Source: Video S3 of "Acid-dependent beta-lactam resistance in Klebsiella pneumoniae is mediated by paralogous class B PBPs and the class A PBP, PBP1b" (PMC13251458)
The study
The authors grow the bacterium K. pneumoniae (urinary tract isolate TOP52) in buffered LB at low (4.8) or neutral (6.8) pH, and test how pH and individual cell wall synthesis genes affect cell shape, division and response to beta-lactam antibiotics.

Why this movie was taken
It is one of a set of time lapses of a mutant lacking ftsI2 (ΔftsI2), a gene for a second copy of the division-associated cell wall enzyme PBP3. Cells were grown in acidic LB, then spotted on an LB agarose pad; other movies in the set use an acidic pad. This one is most likely the neutral-pH pad, although the caption does not state it. Single panel, phase contrast only: bacteria appear dark on a grey background, with no fluorescent marker shown. Imaged at 100×, one frame every 2 min; the printed clock runs from 00:00 to 01:00 (hours:minutes). A scale bar is drawn, but its length is not given.

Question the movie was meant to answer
How do acid-grown ΔftsI2 cells grow and behave after being moved to a pad of different pH?

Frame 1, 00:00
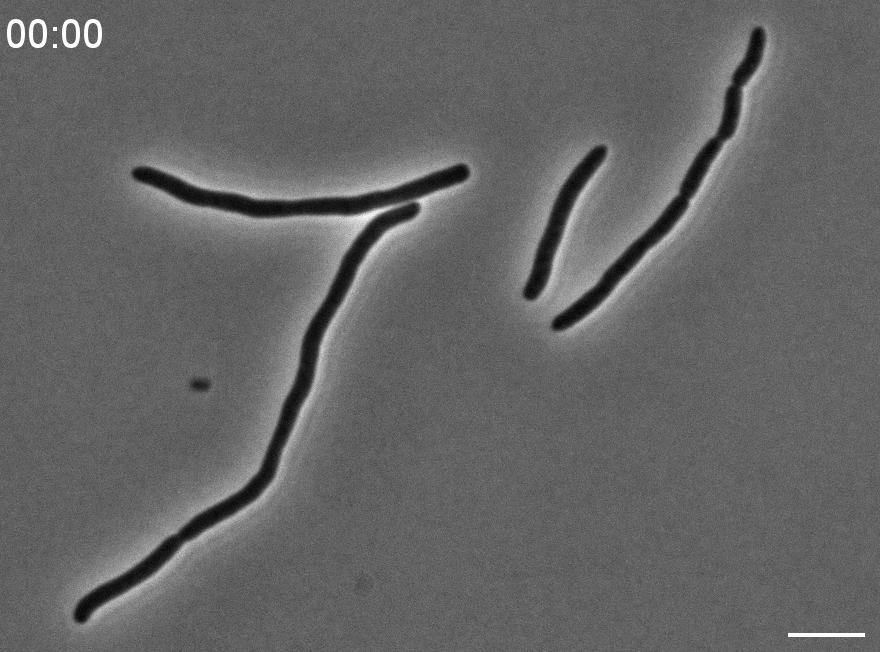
These are Klebsiella pneumoniae cells, normally short rods that lengthen by inserting peptidoglycan along their side walls. They then divide when an FtsZ ring recruits the septal synthesis machinery, including the glycosyltransferase FtsW and the transpeptidase PBP3 (FtsI), which builds the wall of the two new poles. This mutant lacks the second PBP3 copy, FtsI2. In Salmonella, a PBP3 paralogue supports division only in acid, while PBP3 itself works at both neutral and acidic pH [PMC5736910], so FtsI2 may do a similar acid job here. The experiment asks whether acid-grown cells can divide again on a pad of different pH, probably neutral, using the enzymes they still have.

At the start the cells are filaments: they have kept growing while division lagged. The longest is roughly forty cell widths long yet nearly uniform in width, so side-wall elongation and width control appear largely intact and the defect lies mainly in septation. The block is not complete. The filament farthest to the right carries several constrictions, dividing it into short segments at one end and a longer one at the other, and the longest has one distinct narrowing about a quarter of the way from its lower pole, where its width falls by about a third. Phase contrast cannot tell whether these segments are already sealed off by septa. All the filaments are evenly phase-dark, which indicates dense, intact cytoplasm and no lysis.

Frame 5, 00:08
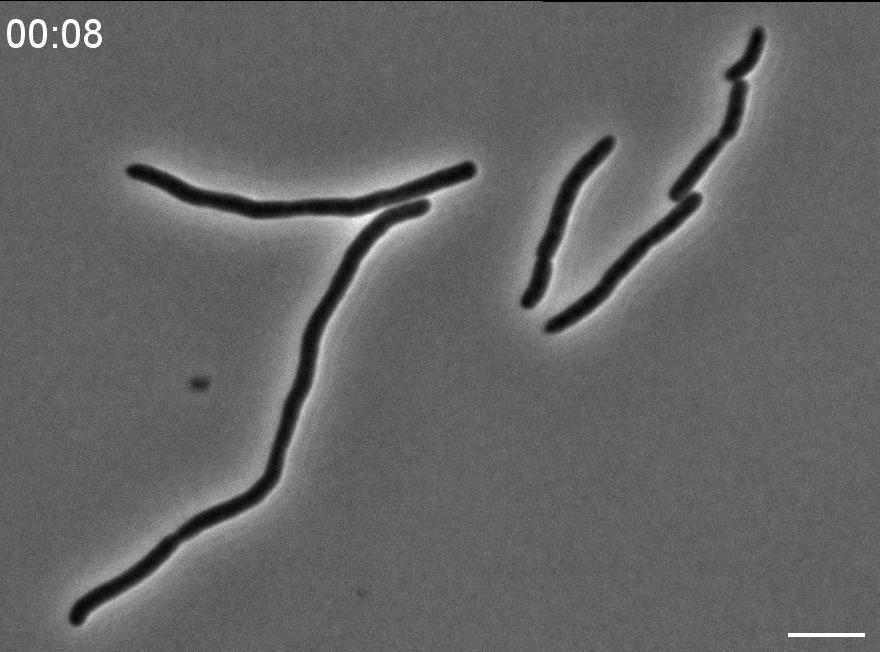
The cells are finishing old divisions and starting at least one new one. The chained filament came apart at two of its constrictions between 00:02 and 00:04, and the freed poles slid past each other as the cells kept growing. Such quick release suggests that the septa there were already nearly or fully built and that amidases, which cut the wall shared by daughters, completed separation. The constriction between these two breaks still holds its cells together.

The short filament shows the more telling change: smooth at first, it is visibly pinched by 00:06 and deeper by 00:08, about a quarter of its length from one pole. Inward septal wall synthesis can therefore proceed without FtsI2, probably through the remaining PBP3; the off-centre site would fit a ring between segregated nucleoids, which are not visible here. This filament also lengthened by roughly a tenth. The two longest filaments extend at their ends but gain no clear new constriction, so recovery is uneven.

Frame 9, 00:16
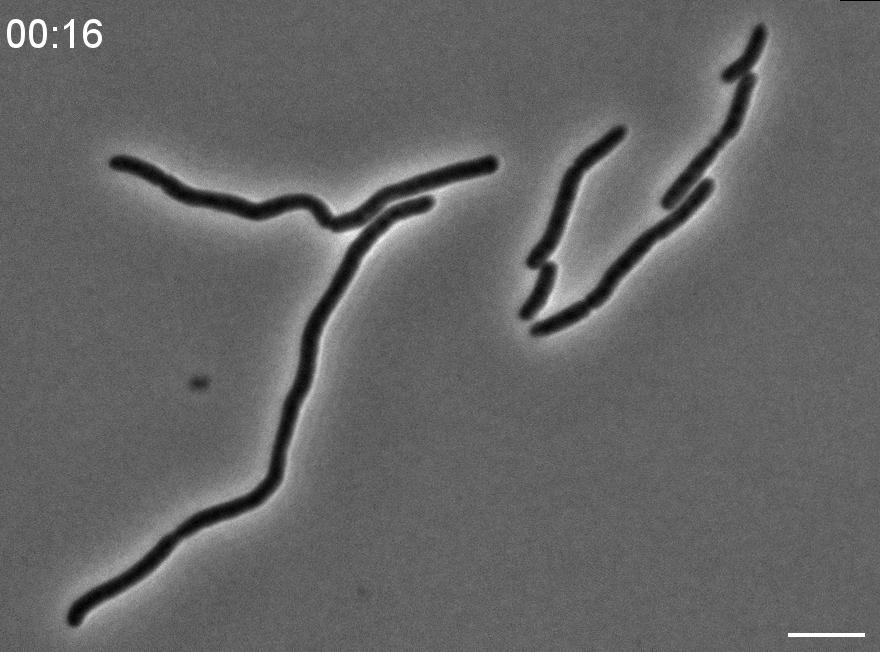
The cells are now completing a division that began on the pad, so the remaining machinery, probably PBP3 with FtsW, can carry a septum from first constriction to separation without FtsI2. The short filament's pinch deepened and its daughters parted between 00:14 and 00:16, about ten minutes after it first showed. The new poles slipped sideways, releasing one short and one roughly threefold longer cell. The long cell freed from the chain, smooth earlier, now has a notch about a quarter of the way from its lower pole and a fainter narrowing toward the other end, suggesting further septation. The chain's last constriction still holds.

Growth remains uneven. The shorter cells lengthened by roughly 15%, while the longest filament barely extended and shows no clear new division site. The upper filament pushed both ends outward and, from 00:12, buckled near its neighbour. Its side wall is probably elongating faster than its ends can slide against the agarose; local wall weakness could also favour the bend.

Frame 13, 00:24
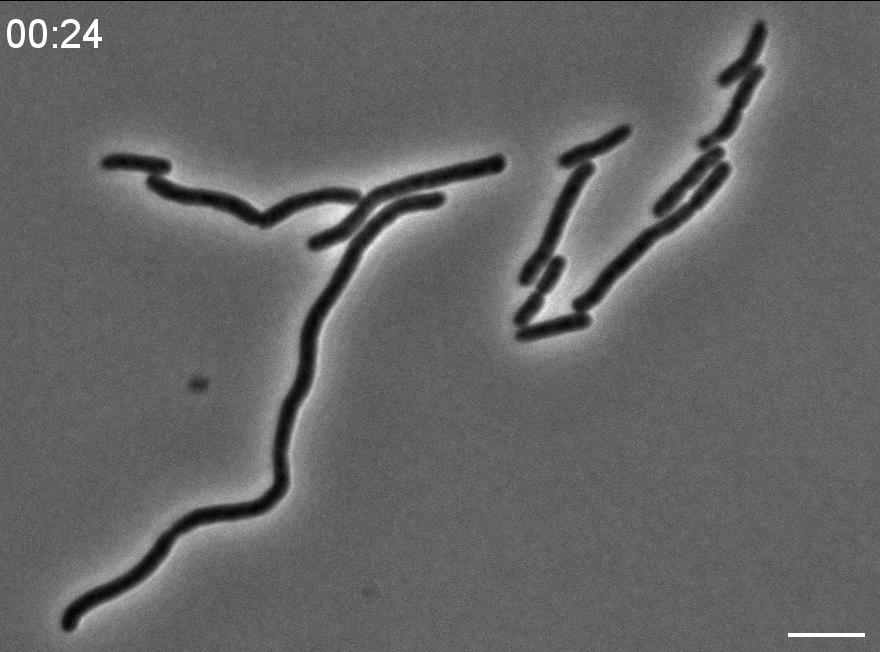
Division has now spread to nearly every cell: five separations finish in eight minutes, so the machinery left without FtsI2, probably PBP3-based, can act at many sites at once. The upper filament parts at its buckle between 00:18 and 00:20, then releases a short cell from its far end by 00:22. Both sides of the break stay phase-dark, so this is septation rather than rupture. The earlier buckle was therefore probably a hinge at a septum already forming, with growth pressure bending it there, and a shallow constriction could have gone unnoticed.

The chain's last constriction and the longer daughter of the short filament also split by 00:20, and the notched long cell does so by 00:24. The shorter daughter, born only around 00:16, is already deeply pinched near its middle, closer to normal rod division.

The longest filament lengthens by about 6% and its bend tightens, yet it gains no clear new constriction, and the narrowing it has carried from the start does not deepen. That old site therefore looks stalled, and elsewhere the filament has perhaps not assembled or activated division rings.

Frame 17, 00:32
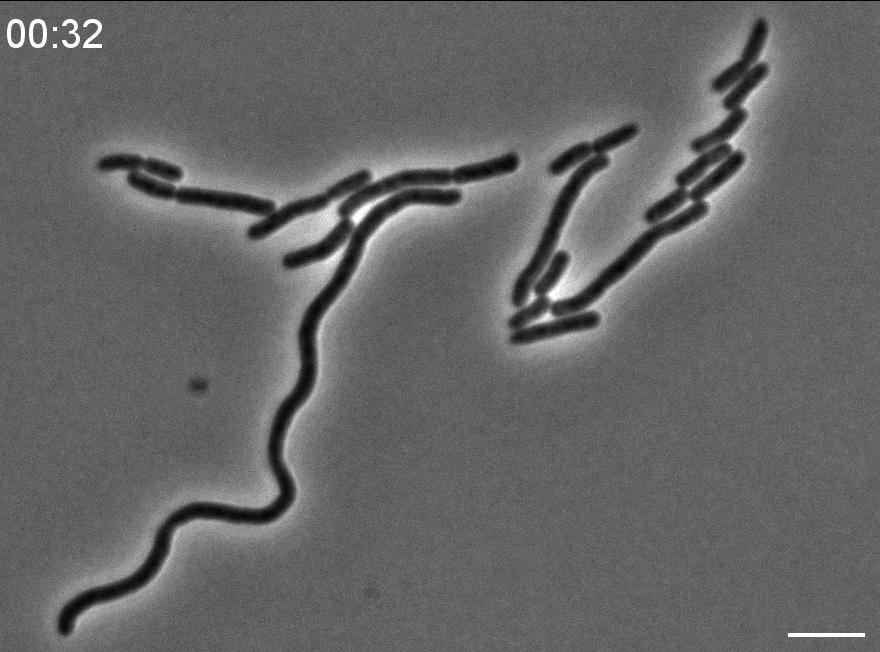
The population is now cutting its stored length into rods faster than it elongates, so cells are getting shorter on average. Both products of the upper filament divide again. The part still kinked at 00:24 separates at that kink by 00:28, which supports the idea that kinks can be hinges at maturing septa. Its left piece then pinches into two, as does the end cell released at 00:22. The neighbouring piece develops two constrictions, seen by 00:28, and the lower one parts by 00:32.

Among the chain's descendants, several septa resolve almost together, leaving a staircase of rods, and the short filament's small daughter splits in two. Several division sites are therefore working within one cytoplasm, consistent with enough remaining septal synthase, probably PBP3.

The longest filament gains no clear new pinch and its old narrowing stays undivided, but it is speeding up: it adds about 10% to its length in these eight minutes, against about 3% in each of the first two such intervals. The bends deepen as it does so. Its growth machinery has recovered before its division machinery, so its block probably lies in ring assembly or activation, perhaps through poor chromosome segregation, which phase contrast cannot show.

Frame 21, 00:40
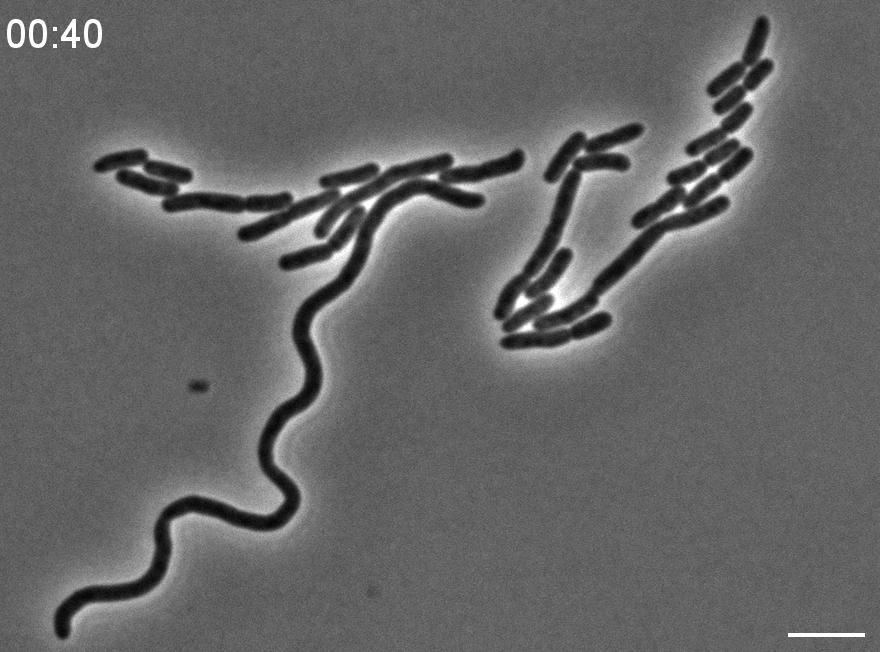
Division continues to outpace elongation, and the chain's descendants are approaching ordinary rod length. Several of its rods have each split again by 00:40, leaving many cells only two to three widths long. This looks like reductive division: filaments with surplus length and probably several chromosomes divide again before much new growth.

Longer cells are catching up. A short rod separates from the upper group by 00:36. In the neighbouring group, the long cell's hooked end becomes its own cell by 00:40, while its opposite end pinches. The rod at the base of that group also divides, its septum visible by 00:38. Without FtsI2, septation therefore remains active across lineages.

The longest filament has completed no division, and its old lower narrowing has not deepened. Its upper end kinks sharply by 00:38 and swings away from the neighbouring cells. Given the earlier hinges, this may be its first new septum; crowding and compression could bend it equally well. Its other bends deepen smoothly as the cell lengthens by about 14% in eight minutes, its fastest growth so far.

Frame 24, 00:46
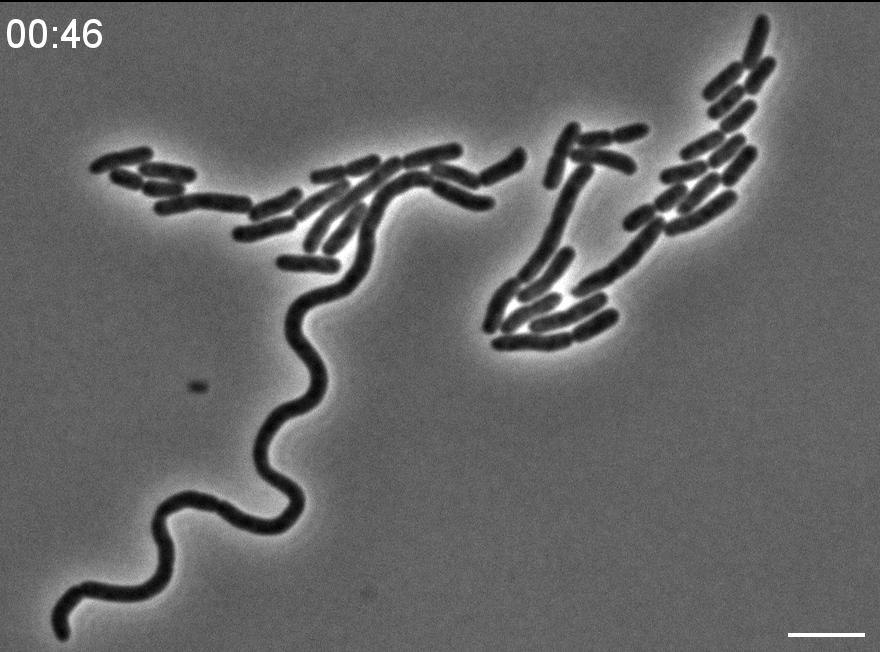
The last holdout is now joining the recovery: the longest filament is constricting near both ends. The kink seen at its upper end from 00:38 has become a distinct notch by 00:44, and by 00:46 the width there has fallen by about half, marking off a rod-length end piece. This favours the hinge-at-a-septum reading over simple buckling, although separation is not yet visible. At 00:46 two shallower sites appear in the lower part: a small notch on the straighter stretch between two bends, and a kink that narrows a rod length from the lower tip. The filament can therefore start several septa without FtsI2, probably with PBP3. The narrowing it began with is not among the sites that deepen. The long middle is still smooth, so ring assembly or activation is probably limiting there, perhaps because chromosomes are poorly segregated.

Elsewhere, septation continues in parallel. By 00:44 several short rods have split into cells two to three widths long, and the long cell of the upper group has been cut in two. The lower end of the long cell leading down from the chain detaches by 00:42. The long cell of the short filament's group keeps elongating without a clear new pinch, so recovery remains uneven.

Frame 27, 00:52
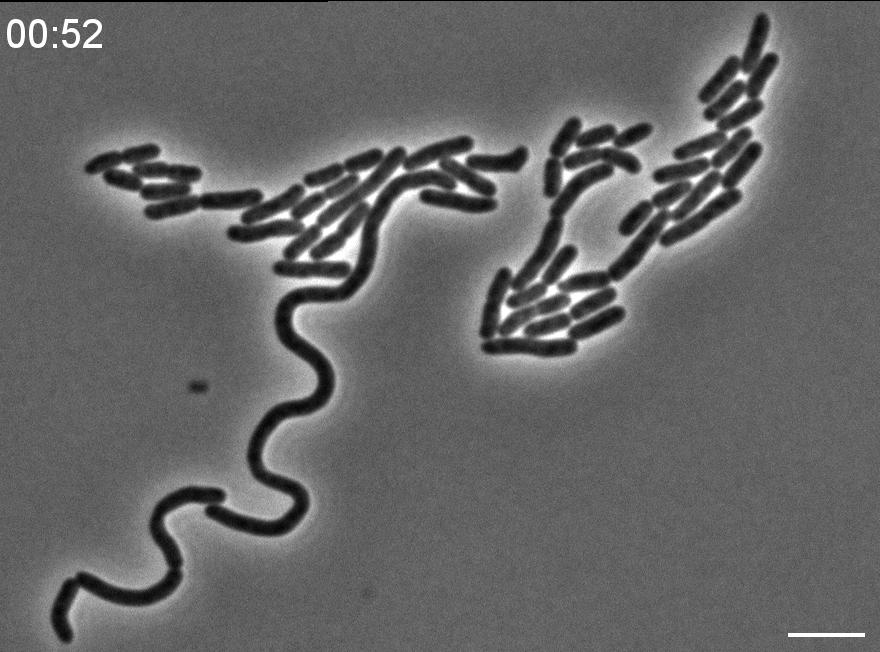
The longest filament is now being cut up from both ends, so its delay was not a permanent block. Its notched upper end piece slides free by 00:50. In its lower part, the small notch between two bends is deep by 00:48, its new poles are offset by 00:50, and they have slid past each other by 00:52. The kink a rod length from the lower tip becomes a cell boundary, and a deep pinch appears between these two sites at 00:50, its cells still touching. Four septa maturing within minutes suggests a release of division along both ends, without FtsI2 and probably through PBP3; rings may have been waiting there, or may have assembled quickly. In E. coli filaments starved of FtsZ, dormant division sites likewise become active once FtsZ returns [PMC5061873]. The long middle stretch remains smooth and unpinched, so recovery varies even within one original cytoplasm.

In the short filament's group, the long cell that had lacked a pinch is sharply notched by 00:50, its halves still joined at 00:52. The long cell leading down from the chain is cut in two by 00:50, with the halves staying in contact. Several rods in this group and in the upper filament's group also split, continuing the reductive division.

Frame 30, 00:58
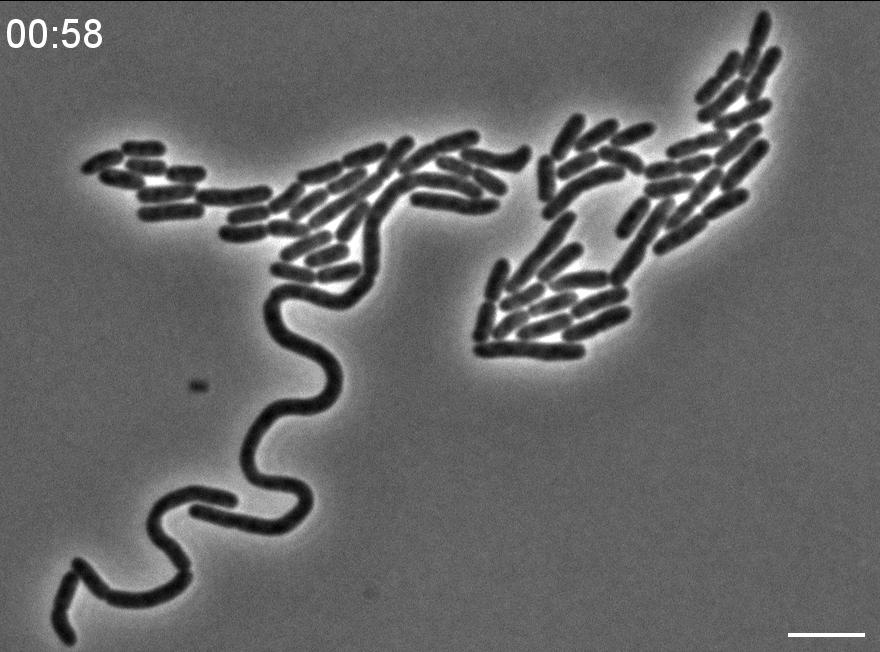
Septation is still turning stored filament length into rods, and most of the new cuts are in rods only a few cell widths long. In the upper filament's group, two rods at the far end split by 00:54, and by 00:56 so have the rod lying against the longest filament and two rods nearby. In the short filament's group, the notched long cell finally comes apart and the upright rod at the edge splits by 00:56. An outer rod of the chain's lineage divides by 00:56 and two of its neighbours by 00:58. Many of these cuts are near mid-cell, as expected if the remaining machinery, probably PBP3-based, is again being placed normally.

The longest filament lags but is extending its division sites. Its lower broken poles slide further past each other, so the pieces are still elongating. The piece next to the lowest one kinks about a rod length from its lower end by 00:56 and is visibly narrowed there at 00:58; given the earlier hinges, this is probably another septum. The deep pinch above it has not let its cells slide apart. The long middle stretch is no longer entirely smooth: by 00:58 a bend beside the upper filament's rods has sharpened into a slightly notched corner. The rest of that stretch stays even in width and phase-dark: alive and growing, with septation not yet visible there.

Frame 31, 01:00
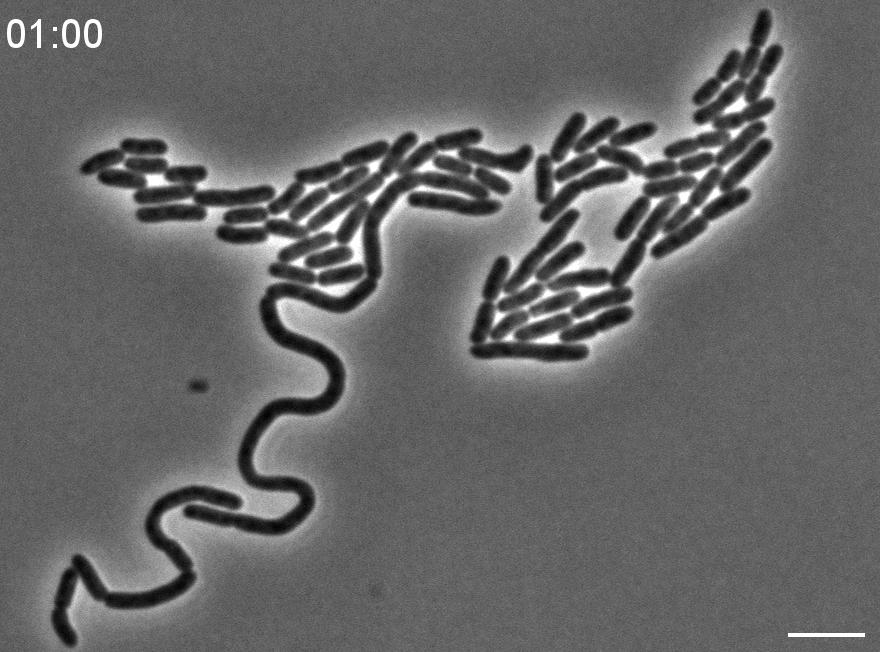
Septation is now reaching into the long middle stretch of the longest filament. The bend beside the upper filament's rods, slightly notched at 00:58, is a clear corner at 01:00, and the next bend down has gained a shallower notch; given the earlier hinges, both are probably septa. Another pinch marks off a rod-length piece beside the lower break. The kink in the piece next to the lowest has become a cell boundary, and the lowest end piece is cut near its middle. The bends between these sites are still unpinched.

Elsewhere, septation comes in a burst: rods already narrowing at 00:58 at the tip of the chain's lineage are cut within two minutes, as are its long linking rod and two rods in the upper filament's group. One rod about eight widths long at the base of the short filament's group still shows no clear cut.

Over the hour, four filaments became more than sixty cells, mostly rods, while total cell material only roughly doubled, and none visibly lysed. These cells can therefore divide without FtsI2, probably using PBP3. Whether the pad's pH released the block cannot be read from this movie alone, and surviving longer cells show that recovery is incomplete.

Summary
Rod-shaped Klebsiella lengthen along the side wall and divide when FtsZ-organised septal synthases build new poles. At 00:00 the acid-grown ΔftsI2 cells are filaments of fairly even width, one already constricted at several sites and the longest carrying one narrowing, so elongation had outpaced septation. Existing constrictions began parting by 00:04. A new pinch appeared in the short filament at 00:06 and separated by 00:16, showing that a septum can be completed without FtsI2, probably through PBP3. Division became widespread at 00:18–00:24, and by 00:40 the chain's descendants were mostly short rods. Stored length was being cut faster than it was added: four cells became more than sixty while total cell material roughly doubled. The longest filament grew slowly at first, about 3% in eight minutes, then sped up to about 14% by 00:32–00:40, buckling into waves. Its upper end was clearly notched by 00:44, two lower sites were visible by 00:46, and pieces were cut from both ends by 00:50–00:52. By 01:00 its long middle stretch had possible septa at two sharp bends but was still continuous. No cell visibly lysed.

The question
Partly. After transfer, the filaments resume or accelerate septation while still growing, and three of the four become groups of mostly rod-length cells within an hour (compare 00:00, 00:16, 00:40 and 01:00). The longest filament responds late and incompletely (00:52, 01:00). ΔftsI2 cells can therefore divide under these conditions, and their filamentation is largely reversible. This fits FtsI2 being needed mainly in acid, as for the Salmonella PBP3 paralogue, which works only at acidic pH [PMC5736910].

The study's companion movies support this, although their captions name neither pad nor dye. The fluorescence movie of this field leaves every cell dark for the hour. In the other pair, most likely the acidic pad, filaments lengthen modestly and divide little. After about 00:30 several segments fill with fluorescence, and some lose phase density, as expected if a dead-cell dye enters damaged cells. The contrast fits a pH effect, but pad identities are inferred, four starting filaments are few, and fresh medium or surface growth could contribute. Confirmed pad labels, replicate fields and wild-type cells are needed.

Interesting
First, the longest filament divided last and began near its ends, while most of its middle stayed smooth. It was also the slowest to grow at first, so late division may partly reflect late metabolic recovery; division protein may be limiting, or unsegregated chromosomes may block ring placement. The narrowing it carried at 00:00 stayed about a quarter of the way from the lower pole until 00:46 without deepening, and appears undivided at 01:00, although new septa formed on both sides. In E. coli filaments starved of FtsZ, old potential sites all become active when FtsZ returns [PMC5061873], so a site that stays idle is unexpected. The delay is clear; its cause is uncertain. Imaging FtsZ and a nucleoid stain across many filaments would test this.

Second, several kinks came before separation at the same place (upper filament, 00:12–00:20; longest filament, 00:38–00:50). Maturing septa may act as hinges under growth compression, or bending may favour septation. I am moderately confident of the association, but smooth bends often did not divide. Labelling septal wall with a fluorescent D-amino acid would show which comes first.

Third, the outer pole at one end of the upper filament's group flares and hooks from about 00:36, is clearly bent by 00:44, and remains so at 01:00. It could be a local wall-shape defect or a tiny unseparated end compartment. I have low confidence from one cell; membrane and wall labelling could distinguish these.

